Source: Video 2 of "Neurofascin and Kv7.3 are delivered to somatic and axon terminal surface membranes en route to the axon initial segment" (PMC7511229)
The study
The authors use live imaging of cultured cortical neurons (prepared from newborn rats) to ask how membrane proteins, mainly the adhesion protein Neurofascin186 (Nfasc186), reach the axon initial segment.

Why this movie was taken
It tests the mobility of Nfasc186 in the axonal membrane by FLIP (fluorescence loss in photobleaching). Neurons were transfected at 3-4 days in vitro with Nfasc186 tagged extracellularly with SEP, a pH-sensitive GFP that reports protein at the cell surface, and imaged about 16 h later by wide-field microscopy. Signal is shown in false colour; no colour key is given, but it appears to run from dark blue/purple (low) to yellow/white (high). Top: distal axon with its terminal at the right; the box, just proximal to the terminal, is bleached repeatedly with a 473 nm laser; arrows mark axon proximal to the box. Bottom: control axon, same acquisition without bleaching. One frame every 2 s; printed clock (min:s) from 00:00 to 04:58. Scale bar 5 µm according to the video caption (the related figure legend gives 10 µm for its stills).

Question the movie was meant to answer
How does surface signal outside the bleached box, on either side of it, behave over time compared with the unbleached control axon?

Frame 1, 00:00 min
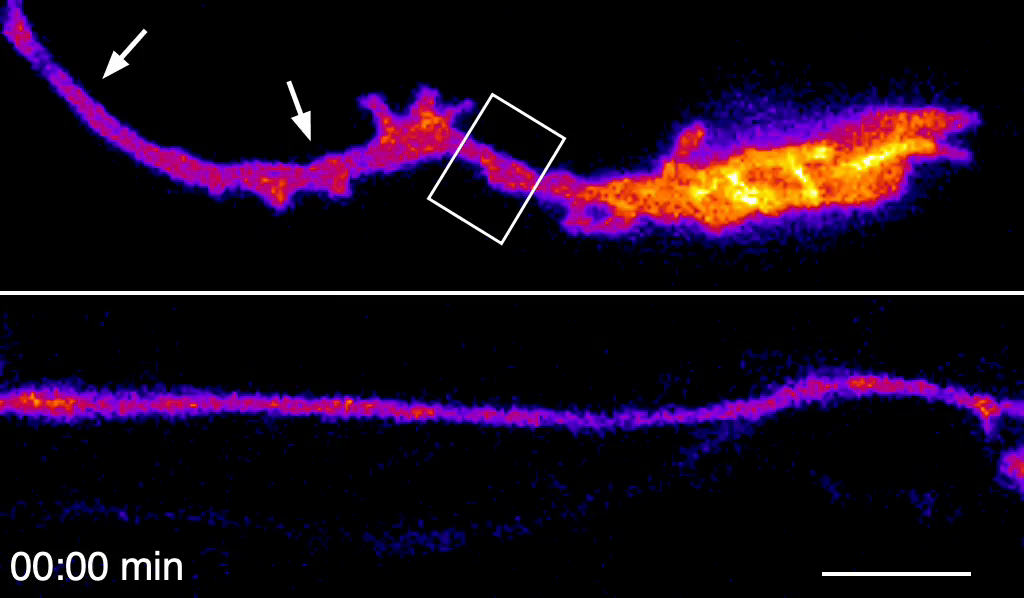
Nfasc186 is a single-pass adhesion protein that ankyrin-G anchors at the mature axon initial segment. This movie asks whether it can move within the membrane of the distal axon, where such anchoring is expected to be sparse. The extracellular SEP tag fluoresces at the neutral pH of the medium and is largely quenched in acidic vesicles, so the signal mostly reports Nfasc186 on the surface.

At the start, Nfasc186 lines the axon continuously, including the shaft inside the box, so no bleached gap is evident yet. The shaft carries short lateral protrusions and opens into a broad, growth-cone-like terminal with the strongest signal. In wide-field, this partly reflects more membrane stacked in depth, and the brightest streaks are probably folds or ridges, so brightness alone does not prove a higher surface density. The control axon is also labelled along its length, with fainter processes nearby.

Repeated bleaching makes the box a sink. If Nfasc186 diffuses, molecules from both sides should wander in and lose their fluorescence; if it is tethered, loss should stay local. The terminal is a dead end connected to the axon only through the box, whereas the proximal shaft can draw on a longer reservoir. The control measures loss from imaging alone.

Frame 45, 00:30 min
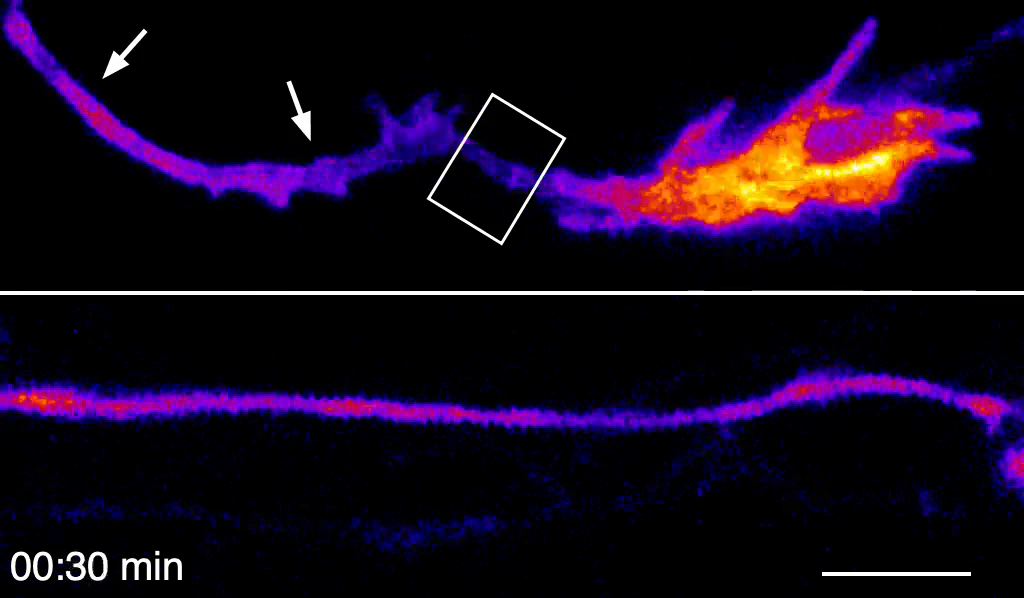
Surface Nfasc186 is already draining into the bleached stretch from neighbouring membrane, which points to lateral mobility. Signal in the box holds until about 12 s, then drops by roughly a third in one 2 s step. The swelling just proximal to it drops by the same amount in the same step, evenly along its length. That is too fast and too uniform for diffusion, so the laser probably bleaches the swelling directly, and the real sink extends about three quarters of a scale bar beyond the box. Past the swelling the shaft shows no such step but fades progressively: by 30 s it keeps about half its signal beside that edge and nearly all of it at the farther arrow. That gradient is what molecules diffusing into a sink should leave. The control axon loses about a tenth or less, so imaging alone does not explain it.

Distally, the neck dims to about two thirds, but the terminal as a whole loses nothing measurable, probably because its large membrane pool drains through a narrow neck. The terminal remains motile, extending a long filopodium and, nearer the tip, a fainter second process, presumably by actin polymerisation, with Nfasc186 along both. Its bright streaks rearrange within seconds, supporting moving folds, so local brightness there is a poor measure of loss.

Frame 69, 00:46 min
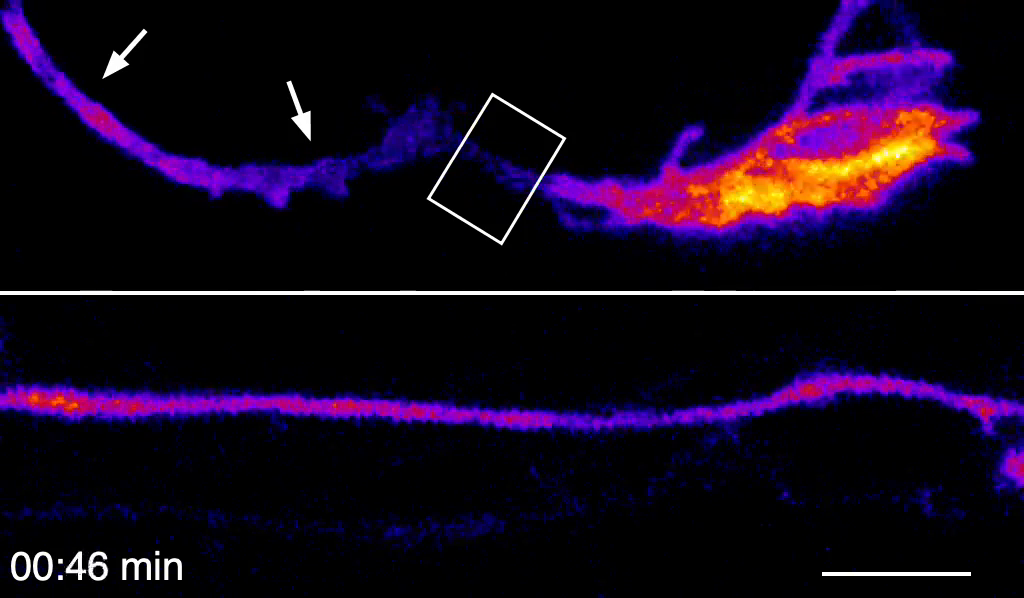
Nfasc186 keeps draining from both sides, and the depleted zone is now reaching farther from the sink. Proximally, the swelling beside the box, which is probably bleached directly, has nearly gone dark. The shaft at the nearer arrow, about one scale bar from the box and just outside the directly bleached stretch, is down to about a third, and the small protrusions beyond it have dimmed. The farther arrow still sits in membrane that keeps nearly nine tenths of its signal. A smooth gradient lengthening away from a fixed bleached edge fits lateral diffusion and makes stray laser light a weaker explanation for the shaft, while the control axon stays essentially steady.

Distally, loss has moved from the neck into the base of the terminal, leaving its outer part brightest. That order is expected if the membrane nearest the exit empties first; the terminal's overall outline has hardly changed, so reshaping alone does not explain the dimming at its base. A side branch grows from the long filopodium from about 34 s and a thin veil follows, while the fainter second process near the tip swings toward the long filopodium and is lost from view by about 40 s. A shorter filopodium nearer the neck thins and bends. The growth cone therefore probably remains healthy and actin-driven despite bleaching.

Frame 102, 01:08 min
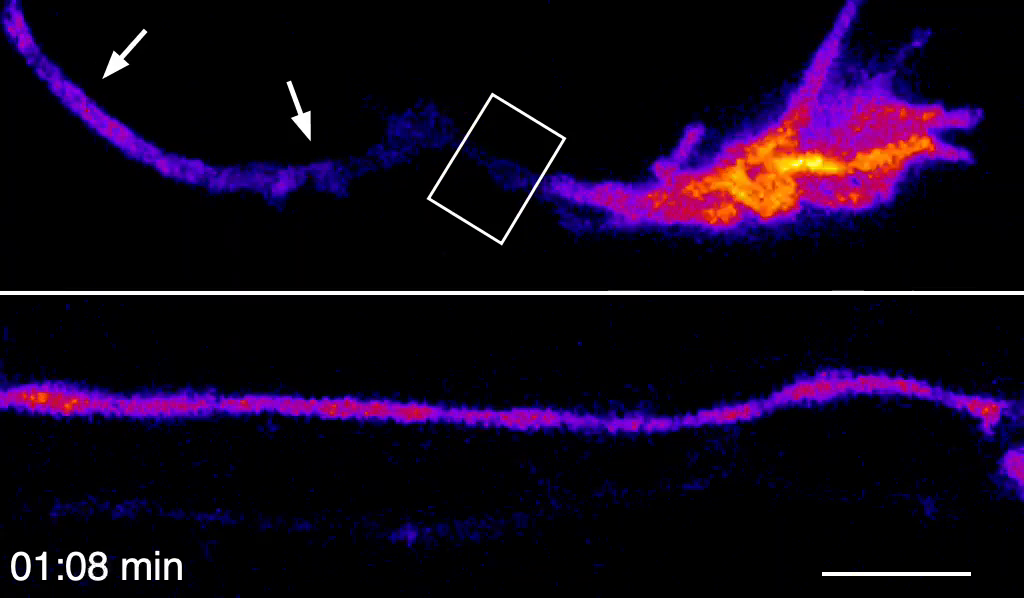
Nfasc186 loss now reaches the farther arrow, about two scale bars beyond the edge of the directly bleached stretch, which strengthens the case for lateral diffusion in the axonal membrane. The shaft there was well labelled at 46 s and now keeps about 70 to 80%. Half of the signal is lost at about 34 s just outside the bleached edge, 44 s about one scale bar out and 68 s about one and a half out, so depletion travels outward along the shaft rather than appearing everywhere at once. Stray laser light would not produce that delay, and the control axon still holds its signal apart from flicker. Faint signal persists in the box, probably molecules caught between arriving and being bleached. The disputed scale bar makes any diffusion coefficient unsafe.

The terminal is losing signal more slowly: its summed signal falls by about an eighth in this interval while the outline of its main body hardly changes, so part of the loss is probably real. Its brightest regions also shrink and shift toward the middle through remodelling. The side branch folds toward the main body by about 52 s, then a thin, fan-like veil spreads beside the long filopodium from about 56 s, probably driven by actin. Thinner membrane looks dimmer in wide-field, so local brightness still mixes diffusive loss with shape change.

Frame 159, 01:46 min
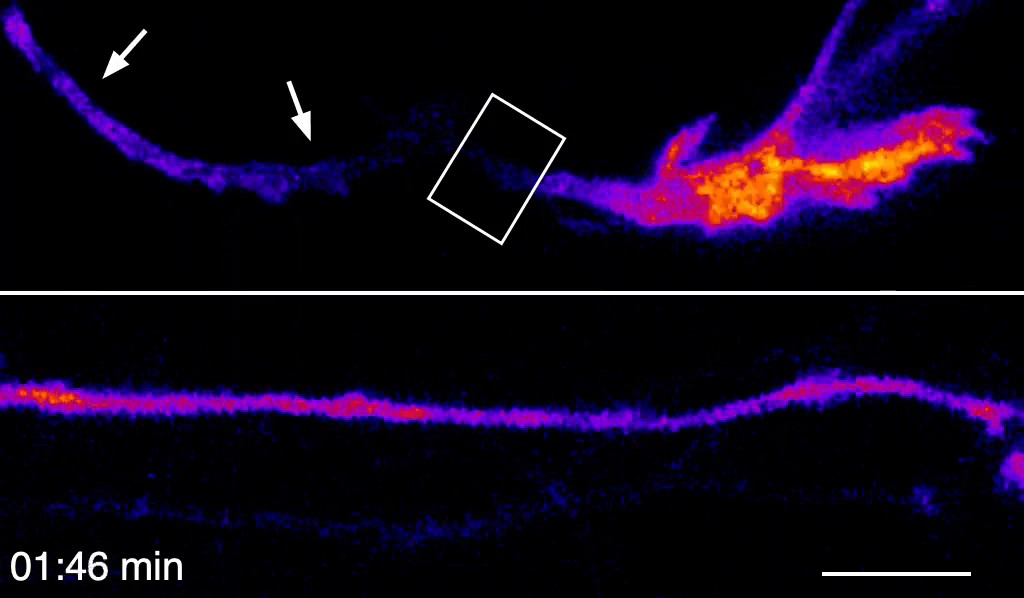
Nfasc186 continues to drain from the proximal axon, slowing near the sink as the depletion moves upstream. The shaft at the farther arrow falls to about half its starting signal, the nearer arrow's stretch is below a fifth, and the swelling beside the box is almost empty. Slowing near the sink is expected of diffusion, because molecules must come from farther away, the gradient flattens and the upstream reservoir keeps resupplying. Such deep loss beyond the directly bleached stretch suggests that most Nfasc186 here is mobile; a large anchored fraction should have left a persistent residue. On bare axons of cultured sensory neurons, SEP-Nfasc186 is likewise highly mobile (PMC8289411). Any delivery of fresh protein to the surface is too slow to offset the loss. The control axon holds its signal, and from about 01:36 a small, well-labelled swelling sits midway along it.

The terminal is still the best-labelled region and loses about another tenth of its starting signal; its neck dims while its base holds. The growth cone also compacts: the veil beside the long filopodium thins, a faint process extends beyond it, and the short filopodium near the neck broadens by 01:46. A bright ridge intensifies toward the tip until about 01:38, then weakens, probably membrane folding and unfolding rather than Nfasc186 arriving.

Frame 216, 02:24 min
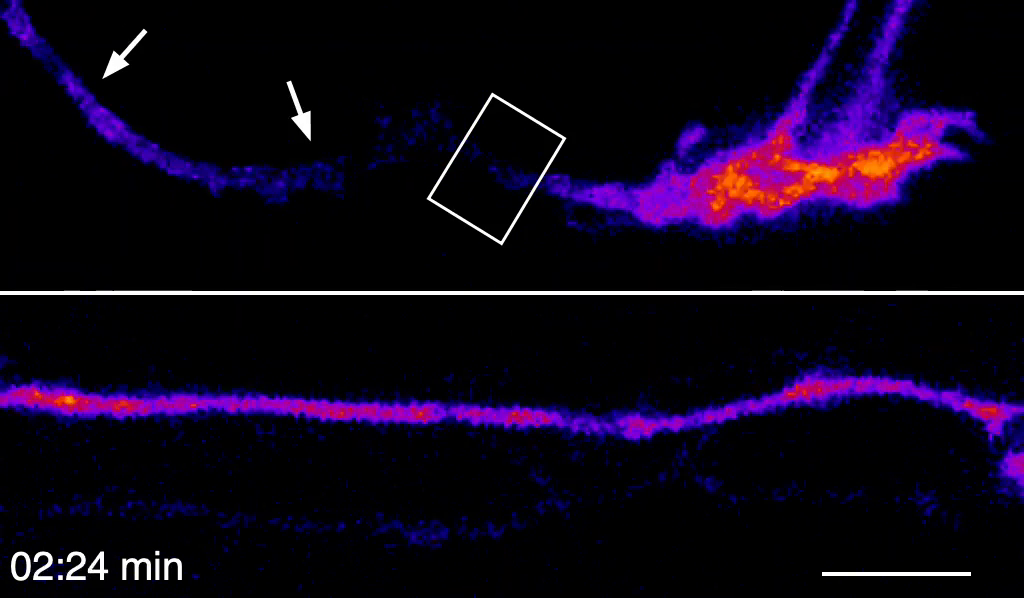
Nfasc186 is now draining visibly from the main body of the terminal, so the sink is drawing on both sides. By 02:04 the terminal has lost more than a tenth of its remaining signal while the area of its body is unchanged, and the broad, bright patch in its proximal half breaks up and dims; the base fades further. Shape change alone therefore explains this loss poorly. The terminal still far outshines its dim neck, probably because a narrow exit limits drainage from a large membrane pool; slower Nfasc186 diffusion in the growth cone could add to this.

Proximally, the shaft and protrusions at the nearer arrow approach background, and the farther arrow's stretch dims slowly, as expected of a shallow gradient still feeding the sink. The control axon holds its signal, and its labelled swelling now travels along it, covering nearly two scale bars between about 01:56 and 02:24 (0.3 to 0.7 µm/s, depending on the scale bar). It is probably membrane bulging over a passing organelle, or a carrier that is not acidic inside; the movie cannot tell which.

The growth cone keeps remodelling. Its short filopodium thins until little more than a small knob stays clear, by retracting or tilting out of focus. A second labelled process appears beyond the veil from about 01:48, swings toward the long filopodium, blurs around 02:04 and is sharp again by 02:18. The tip splits into slender prongs by 02:24, probably through actin turnover.

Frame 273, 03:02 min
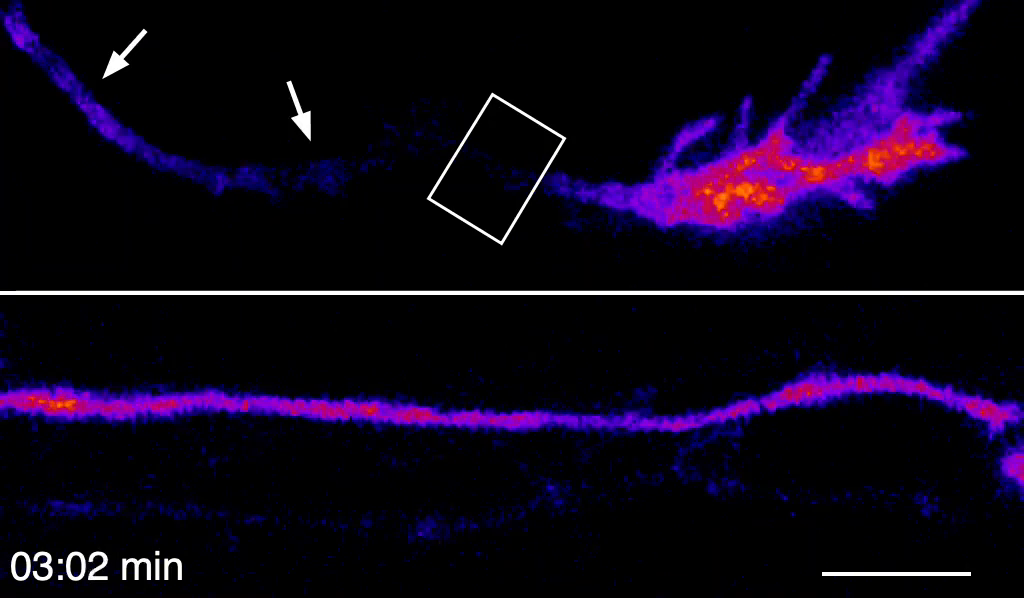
Nfasc186 keeps leaving both sides, but the proximal axon has little left to lose. The nearer arrow's stretch and the old swelling are almost at background, and the farther arrow's stretch dims only slightly, consistent with slow resupply from upstream. The neck is fainter, but the terminal's summed signal falls by only about a tenth. A bright ridge strengthens in mid-terminal until about 02:50, probably by folding, before the brightest patches shrink and weaken by 03:02. The control axon remains well labelled; its travelling swelling stops at about 02:28 and has faded by 02:38.

Part of the terminal's change is again remodelling. Its lower margin pulls in from about 02:36, leaving a narrow spike, so less overlapping membrane may contribute to the dimming. The second process folds against the long filopodium at about 02:34, then swings away toward the tip, drawing the veil with it. The long filopodium itself shortens steadily from about 02:46. The small knob lengthens into a curved filopodium and a thin new one emerges next to it by about 02:48, probably by actin polymerisation. Both carry Nfasc186, probably drawn from adjoining membrane.

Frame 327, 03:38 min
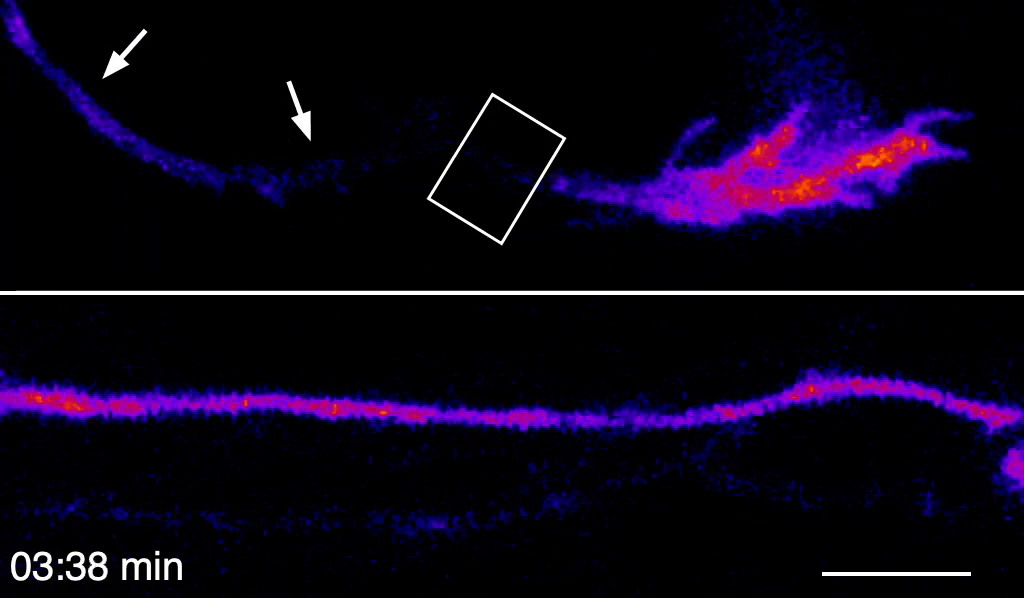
Nfasc186 signal now falls most in the half of the growth cone nearest the neck, leaving a gradient within the terminal: dim at the neck and base, brightest toward the tip. The large bright patch nearest the neck shrinks from about 03:08 and is no longer distinct by 03:38, while the distal ridge persists. Loss from the exit side first fits diffusion toward the sink, although shifting folds probably contribute as well: a mid-terminal ridge brightens around 03:26, then weakens. The farther arrow's stretch falls from under a half to about a third of its starting signal, so upstream resupply still lags behind loss, while the control axon stays well labelled.

The growth cone is also drawing in its protrusions. The long filopodium shortens, its remnant loops at about 03:32, then appears as a short, thick spike; the thin new filopodium has vanished by 03:14. This probably reflects actin retrograde flow outpacing assembly. The veil-bearing process fades unevenly, partly reappears at 03:26, and ends as diffuse haze, so it has probably lifted out of focus rather than simply lost Nfasc186 or retracted.

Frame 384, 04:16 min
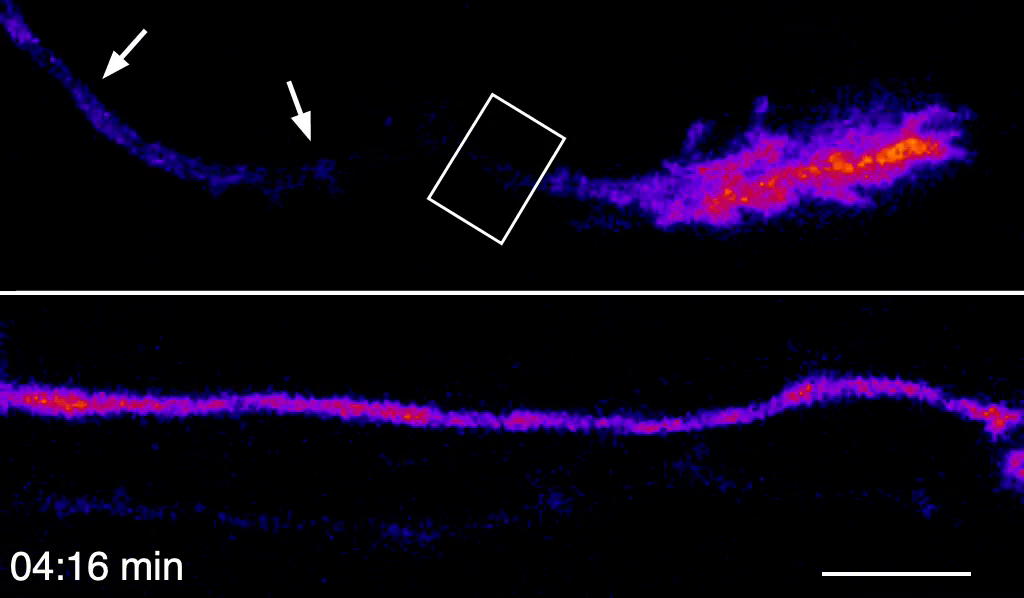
Nfasc186 drainage has become slow enough that remodelling of the growth cone now dominates what changes. Proximally, the farther arrow's stretch dims only slightly and still grades down to near background at the nearer arrow, so upstream resupply probably nearly keeps pace with loss to the sink. The neck remains faint and the control axon well labelled.

The terminal's signal rises: after dipping until about 03:50, its summed signal recovers by nearly a fifth by about 04:08, with no matching rise in the control. A ridge in its proximal and middle parts brightens around 03:56 to 04:02, then the brightest membrane lies toward the tip by 04:16. Folding within the focal plane would mostly redistribute signal, so membrane returning into focus probably contributes. Fresh insertion is also possible, since the same study's movie of vesicle fusion shows SEP-Nfasc186 events at an axon terminal, but no discrete fusion event can be resolved here.

The thick spike rounds into a blunt lobe, sends out a thin filopodium by 04:10 and then flattens, while the curved filopodium shortens to a stub. The out-of-focus process disappears after 04:02 and haze then surrounds the distal margin, so it may have folded back onto the terminal, which would add membrane just as the signal rises.

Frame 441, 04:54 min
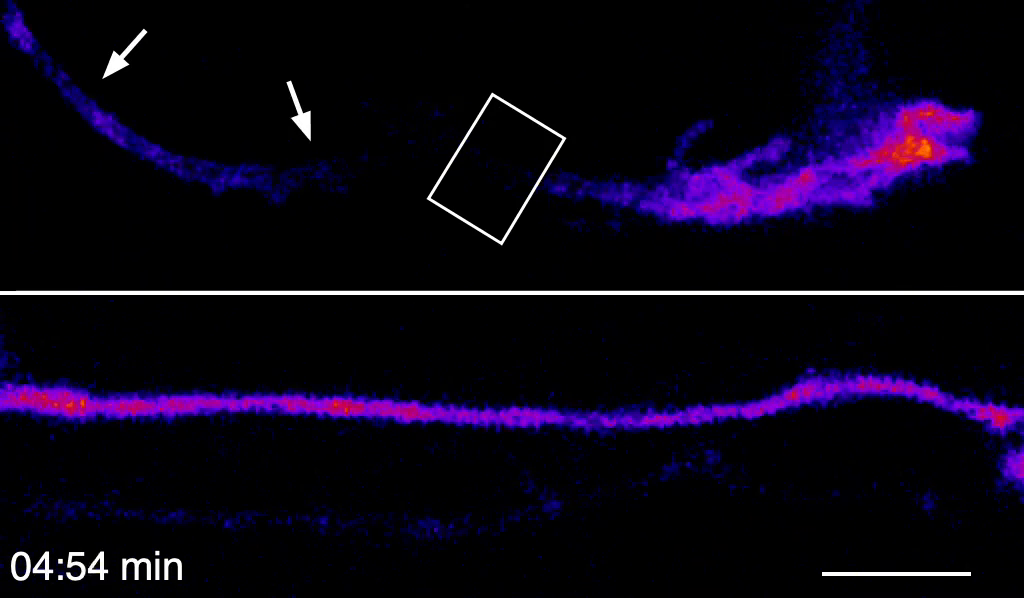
Nfasc186 signal in the terminal declines again, but unevenly. Its proximal and middle parts dim from about 04:22, the proximal part to about half in under 40 s, while the tip becomes slightly brighter, leaving a gradient from a faint neck to the brightest membrane at the tip; the terminal's summed signal falls by nearly a third. Drainage toward the sink would produce such a gradient, but this is faster than the drainage seen earlier, and the terminal also narrows, so membrane shifting toward the tip or out of focus probably contributes much of it. The proximal axon barely changes and keeps its shallow gradient, with upstream supply probably nearly balancing loss. The control axon still keeps nearly nine tenths of its signal, so imaging alone cannot explain the near-five-minute depletion on both sides. Together these support a largely mobile surface pool of Nfasc186 in the distal axon, with the terminal draining more slowly.

The growth cone stays active: its thin filopodium is lost by about 04:30, the curved stub lengthens into an arc, a ridge separates into a finger, and the tip forms two lobes. Haze beside the tip spreads outward into a diffuse column by 04:54, probably membrane extending out of focus, which also removes overlapping signal from the terminal.

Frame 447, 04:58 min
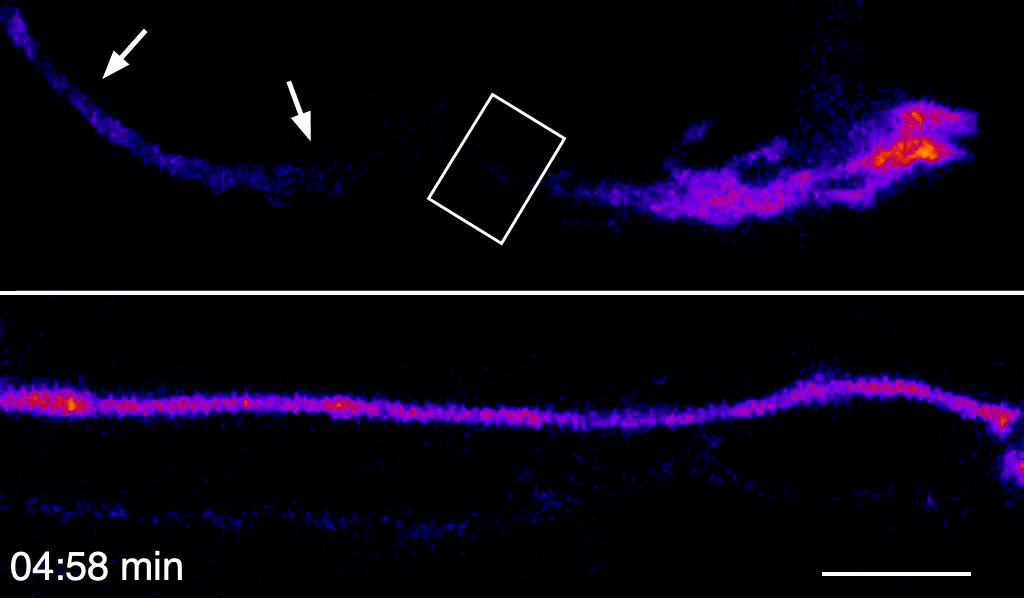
Nfasc186 shows no resolvable further loss in these last four seconds, as expected now that drainage into the sink is slow. The proximal axon keeps its shallow gradient, from weakly labelled membrane at the farther arrow to near background at the nearer one, and the control axon holds its signal.

The growth cone is still remodelling. A narrow gap opens between two strands in its distal half, while the ridge at the tip strengthens, probably because membrane is refolding there rather than because Nfasc186 is arriving. The arc-shaped filopodium loses signal along its shaft, leaving a seemingly separate tip; it has probably thinned or tilted out of focus, since severing cannot be shown here.

Over the movie, surface Nfasc186 is depleted on both sides of the sink but not in the control, which supports lateral mobility in the distal axon. The terminal's residue probably reflects a large pool behind a narrow neck, though a less mobile fraction there remains possible.

